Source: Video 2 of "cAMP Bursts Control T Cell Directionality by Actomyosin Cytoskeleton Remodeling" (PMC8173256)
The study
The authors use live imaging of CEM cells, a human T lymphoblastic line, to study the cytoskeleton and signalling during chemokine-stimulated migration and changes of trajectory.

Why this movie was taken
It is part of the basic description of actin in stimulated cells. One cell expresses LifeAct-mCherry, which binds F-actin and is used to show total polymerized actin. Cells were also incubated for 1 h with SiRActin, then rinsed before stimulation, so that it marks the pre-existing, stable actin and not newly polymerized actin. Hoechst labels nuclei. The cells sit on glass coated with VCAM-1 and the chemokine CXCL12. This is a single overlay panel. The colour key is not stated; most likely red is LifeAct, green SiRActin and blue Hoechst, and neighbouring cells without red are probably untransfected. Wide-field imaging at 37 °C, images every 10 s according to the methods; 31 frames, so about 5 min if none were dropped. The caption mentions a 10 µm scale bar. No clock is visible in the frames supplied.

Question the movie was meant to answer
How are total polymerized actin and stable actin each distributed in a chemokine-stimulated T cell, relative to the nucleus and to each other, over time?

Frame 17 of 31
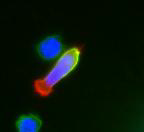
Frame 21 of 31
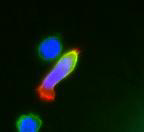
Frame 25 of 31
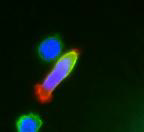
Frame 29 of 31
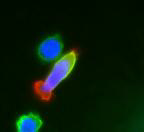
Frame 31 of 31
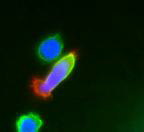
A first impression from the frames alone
SiRActin signal rises in the neighbours after the dye was rinsed out. SiRActin brightens clearly around the lower cell and more modestly around the round neighbour, mostly in the second half. The LifeAct cell's cup rises only slightly, near the end. A rinsed probe that marks only pre-existing filaments should not gain signal, so residual or redistributing dye may be labelling filaments assembled after stimulation, or old cortex may be condensing. A focus shift upward is a serious rival: the flat LifeAct front dims centrally while the rims of the rounder cells become brighter and crisper over the same frames. Background haze also rises. The rise is seen; its cause is inference.

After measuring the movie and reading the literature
Rinsed actin dye brightens in two neighbouring cells
In two T cells beside the one being studied, a dye meant to mark only old actin filaments becomes about 1.7 and 2.3 times brighter by the end of the film, after it had been rinsed away, while the one studied cell stays almost constant; the cause could not be tested.

The test that would settle this is missing. Neither brightening cell carries LifeAct, and there are no z-stacks, raw images, extra washes or unstimulated rinsed controls. The brightening is seen; its cause is not.

The paper treats SiRActin as a mark of old filaments: resting cells are stained, rinsed and then stimulated, so that new actin should stay dark. If so, cells should keep or lose signal. In Movie 2, two of two bystanders gain it. With local background removed, the lower cell ends about 2.3 times and the round cell about 1.66 times brighter, while the one LifeAct cell stays within about 10% of its start. Rises begin near frames 19.5 and 24.5.

Several trivial causes fail. Pixels of equal brightness behave differently in different cells, so display scaling is not the answer. The lower cell's gain is about twofold in every aperture of 12 px or more and in a region tied to its nucleus, so it is not more cell entering the frame. Focus is not favoured, since the gain does not depend on aperture in either cell and the LifeAct cell's red contrast is flat. Against me, green and blue fine contrast in the lower cell do increase modestly. Haze also rises over the same frames, most at the lower right. It is too smooth to draw the cell outlines, but may point to dye or light from off frame.

Other movies give limited support. In Movie 3 one round bystander rises, falls and then rises 2.15-2.29 times, independent of the migrating cell (r = 0.03). But its Hoechst contrast sharpens 1.29 times over the same interval (r = 0.63 with the signal), Hoechst total rises 5%, and black-level clipping could lower the true ratio to about 1.6-2.0. It is a qualified repeat, one of five movies. Movie 7 shows a partial gain, Movies 4 and 9 fall, and Movie 8 is saturated.

The best explanation is net binding of dye that survived the rinse, about 45%. A published rinse-and-follow study models SiR-actin binding as reversible and dependent on turnover (PMC6637207), though its rinsed cells lost signal. Tight binding in rinsed fixed cells speaks the other way (PMC12684325). Dye from an off-frame source remains open.

The paper plots front/back ratios, which cannot show a whole-cell gain; the kymograph images in the Word supplement could not be opened. Its front-back asymmetry is not challenged. What remains is a caution limited to these cells: after rinsing, total SiRActin signal was not constant.

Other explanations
1. Dye arriving from outside, for instance from a bright or damaged off-frame cell (about 20%; would also be new binding, but not of dye left in the cell). For: haze, accelerating rise, lower cell first. Against: LifeAct cell adjacent to the round cell barely responds. Untestable: source is off frame.
2. Focus shift (about 15%). For: lower-cell green contrast 0.112 to 0.137 and Hoechst contrast 0.20 to 0.24; LifeAct-cell green contrast falls 0.197 to 0.155. Against: gain independent of aperture in both bystanders, while wide-field defocus should mainly move light between rim and halo; LifeAct red contrast flat (0.15 to 0.147); round-cell blue contrast flat. Needs z-stacks.
3. Stray light from an off-frame object (about 10% as main cause; likely contributes to the haze). Against: haze is smooth, gain follows the cell outlines and survives local subtraction.
4. Condensation of old cortex (about 8%). For: lower-cell outline 411 to 364 px. Against: it should conserve the total, which doubles.
5. Per-frame display scaling (below 5%). Against: pixels of the same starting level double in the lower cell and stay level in the LifeAct cell.
6. More of the lower cell entering the frame: accounts for about 10% at most; gain is 1.98x in a region tied to the nucleus.

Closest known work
Nearest: PMC6637207 (opened). Stem cells stained with SiR-actin, rinsed and followed; reversible binding model in which signal depends on actin turnover. Same: signal after rinse is not a fixed amount. Different: its rinsed cells lost signal and its gains were with dye supplied. Left as new: a gain after the rinse, in 2 bystander T cells of one movie, over about 2 min, cause untested.
PMC12684325 (opened): high affinity and stable signal after medium exchange in fixed cells; speaks against easy exchange.
PMC6567851 (opened): SiR-actin in macrophages falls in microgravity within seconds and then adapts; different cue and direction.
PMC8303455 (opened): about 100-fold fluorogenic, dye kept present.
PMC5762308 (opened): dye present during repolymerization.
Other search hits were read only as openings. The original probe paper did not come up and was not opened.

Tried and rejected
Display scaling (grey-level quantiles), entry of the lower cell into frame, red bleed-through (lower cell red 4.9 to 7.1) and uneven illumination (LifeAct cell beside the round cell stays flat) were tested and do not explain the gain. Focus was tested by apertures and by fine contrast in three channels: not favoured, not excluded. My first Movie 3 count by fixed boxes was contaminated by the migrating cell and was replaced by segmentation. My earlier reading of Movie 3 as a clean repeat was weakened by the added test in a check. Movie 8 totals dropped for saturation.

